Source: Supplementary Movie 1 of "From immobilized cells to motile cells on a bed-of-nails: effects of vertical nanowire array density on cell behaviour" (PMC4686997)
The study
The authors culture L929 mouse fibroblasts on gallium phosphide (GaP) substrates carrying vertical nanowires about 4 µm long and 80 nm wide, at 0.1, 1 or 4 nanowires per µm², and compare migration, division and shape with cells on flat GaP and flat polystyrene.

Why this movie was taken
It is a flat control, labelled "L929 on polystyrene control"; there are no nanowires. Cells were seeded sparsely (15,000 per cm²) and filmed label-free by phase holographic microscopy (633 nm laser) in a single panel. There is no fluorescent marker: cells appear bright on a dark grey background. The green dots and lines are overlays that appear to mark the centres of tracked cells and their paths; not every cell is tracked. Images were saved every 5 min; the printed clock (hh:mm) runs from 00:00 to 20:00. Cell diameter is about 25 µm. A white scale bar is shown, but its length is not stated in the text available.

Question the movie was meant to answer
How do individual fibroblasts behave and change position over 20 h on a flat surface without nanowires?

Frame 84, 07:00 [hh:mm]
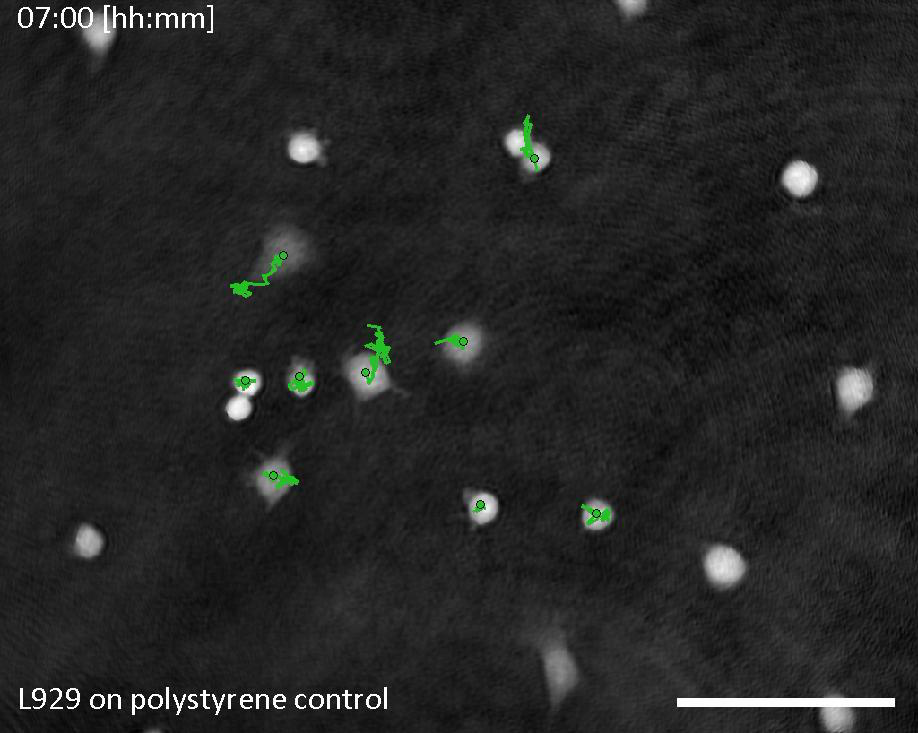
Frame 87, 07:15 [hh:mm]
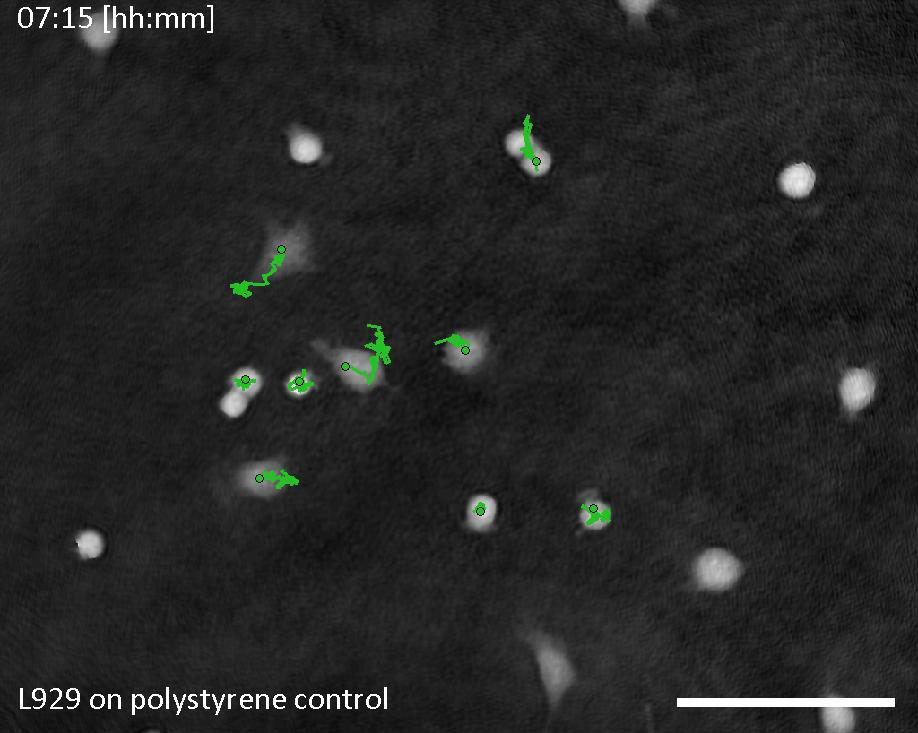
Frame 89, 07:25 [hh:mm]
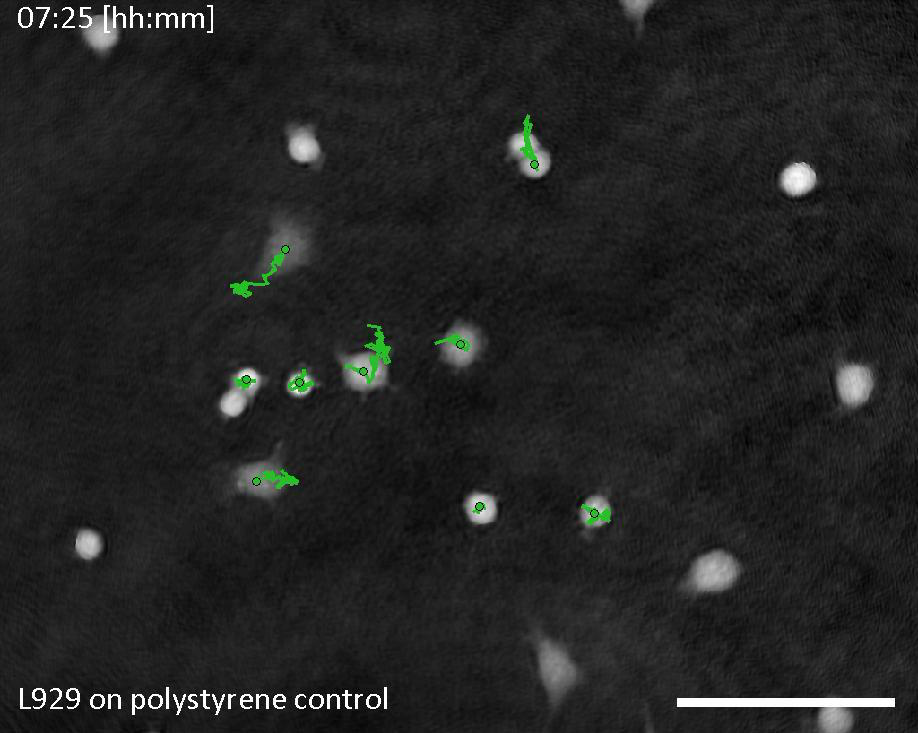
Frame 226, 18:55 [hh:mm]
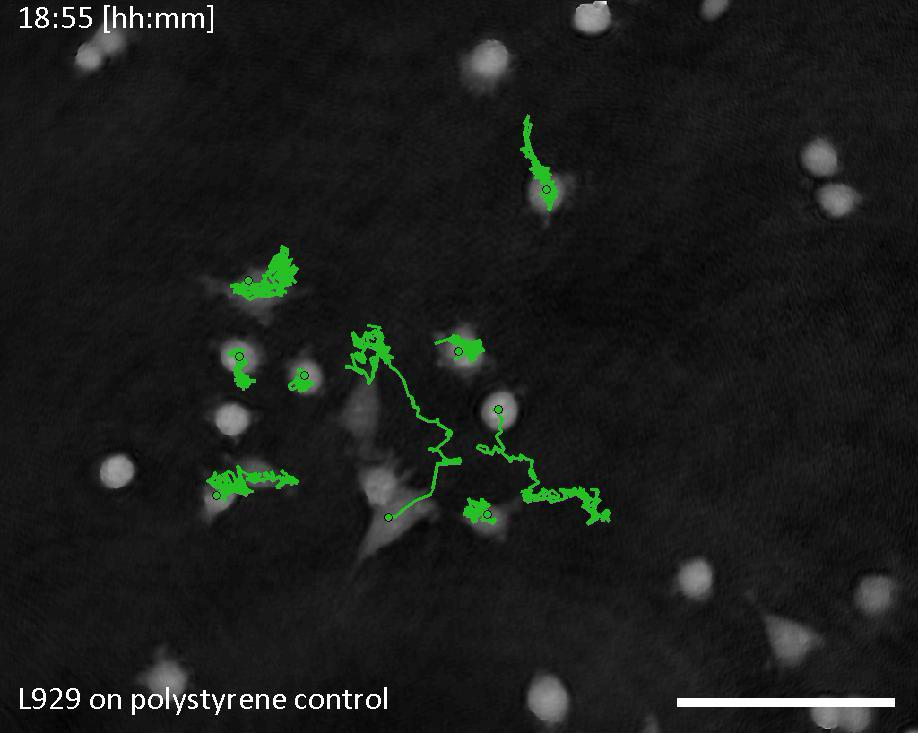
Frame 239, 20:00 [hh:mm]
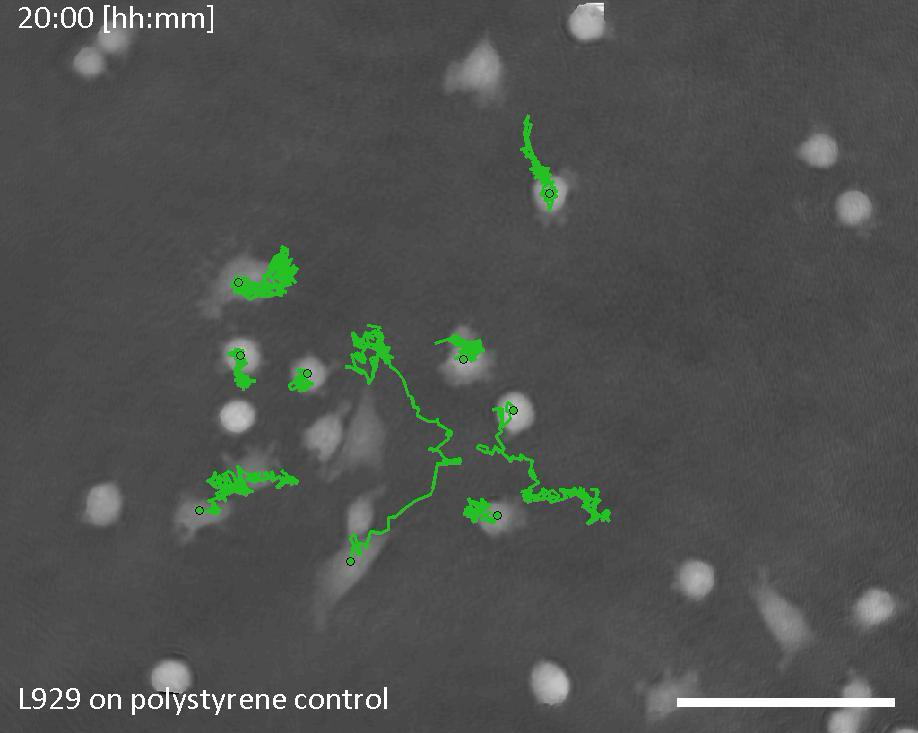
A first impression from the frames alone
A dividing fibroblast forms two lobes that draw together and stay as one body for about four hours. Seen, from my earlier close viewing: the cell rounds and splits into two lobes at about 15:30, and the lobes are one body by 16:05. The contact sheets show a single spiky body at this track from 17:40 to 20:00. Established: furrow regression gives a binucleate cell. Inference: cytokinesis failed on flat plastic, with no nanowires to obstruct the furrow, which would bear on attributing multinuclear cells to nanowires. The frame of the split is not in these sheets, and stacked or re-adhered daughters remain possible.

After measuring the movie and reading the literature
A flat-surface cell starts dividing, then re-merges
On ordinary flat plastic, one mouse fibroblast of eight seen to split in this film pinched into two lobes and within about 45 minutes regained a single outline that lasted to the end of the film, which is probably a failed division although its centre is hidden by the tracking line.

The decisive test is missing: no nuclei or membranes are labelled, and the tracking line hides the centre of this cell. Failed cytokinesis is therefore an inference from shape and phase.

The event itself is real. On flat polystyrene, the right-hand cell of the central pair is a smooth sphere for about 40 minutes (frames 177-184). It has two lobes from frame 185, with a sharp cleft still visible at 188-190. The cleft fades at 190-191, and by about frame 194 the outline is single. It stays single, broader and spiky, to the last frame about four hours later. This was 1 of the 8 splitting cells noticed in the movie, without an exhaustive count.

Was a daughter lost? Phase measured frame by frame fell about 15%, while two other cells rose 7-10%. The tracking line itself removes signal when pasted onto clean cells. With one fixed mask, phase is 98-106k before and 101-106k after. No half-loss appears, though the mask limits precision.

Are two sisters simply pressed together? Three other divisions were measured. All drop to an axis ratio near 0.5 and stay two bodies for hours, but two of the three draw together to about 0.7 before parting again. The target falls from about 0.95 to 0.54, rises to 0.87 at frame 194, then ranges from 0.66 to 0.88. At frames 202 and 214 it touches the two-lobe range, so the measure alone does not settle the matter. What favours regression is that no cleft reappears in the visible part. I put furrow regression at about 65% and pressed sisters at about 28%.

In the other four movies opened there is one possible parallel, a large cell on sparse nanowires. The other three were only sampled.

The source paper does not describe this event in the text read. Its Fig. 9 plots about 0.5% multinuclear cells on polystyrene and about 17% at 1 nanowire per square micrometre. The group's earlier paper filmed aborted L929 divisions on long nanowires, and counted 0.1% multinuclear cells on polystyrene. What remains new is one filmed probable example on flat plastic. It sets no background rate, shows no cause, and does not weaken the nanowire comparison. Raw phase without the overlay, or nuclear and membrane labels, would decide it.

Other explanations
1. Two complete daughters pressed together or overlapping, possibly still bridged, with the boundary under the overlay: about 28%. For: 2 of 3 measured controls draw together temporarily; late axis ratio overlaps at f202 and f214. Against: no cleft in the visible part for about 4 h, while both controls part again.
2. Late fusion of completed daughters: about 3%. Pixels cannot separate it from regression.
3. Blebbing or shape change without mitosis: about 2%. Against: long smooth rounding and near-equal lobes, as in the controls.
4. Loss of one daughter: about 1%. Against: no half-loss of phase with the fixed mask, no departing body. The overlay bias limits this test.
5. Focus, contrast or splice artefact: about 1%. Against: the sequence runs over ten frames and neighbours are unaffected.

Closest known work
Nearest, opened: PMC4282547 (passages). Same group, L929 line and holographic method. It films aborted divisions that end as one large cell on long nanowires, less often on medium ones; on polystyrene it reports division as expected and 0.1 ± 0.1% multinuclear cells. What is left as new: one filmed probable example on flat polystyrene with a visible cleft that disappears.

PMC4686997 (source, opened): about 0.5% multinuclear cells on polystyrene, Fig. 9.

PMC4730212 (passages): loss of SEPT7 causes cytokinesis failure and multinucleation in mouse fibroblasts; genetic, not spontaneous.

Not opened, abstracts or openings only: PMC4891019 (cytokinesis regression after chrysotile); PMC4910772 (live imaging of binucleated-cell formation under carbon nanotubes); PMC4274116 (mass partitioning at cytokinesis in mouse fibroblasts).

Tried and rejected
- First segmentation script returned nothing; rewritten.
- The 15% phase loss with per-frame infill was attributed to overlay bias after a paste test and a fixed-mask repeat. This is an inference: cell shape also changes, so the bias need not be constant.
- Solidity gave 0.83-0.97 in the target and did not separate it from controls.
- Looking for two nuclei failed: overlay covers the centre.
- No failure rate was calculated; divisions were not counted exhaustively in any movie.
- My first draft said the late axis ratio never returned to the two-lobe range. The numbers contradict that at f202, and the claim is withdrawn.

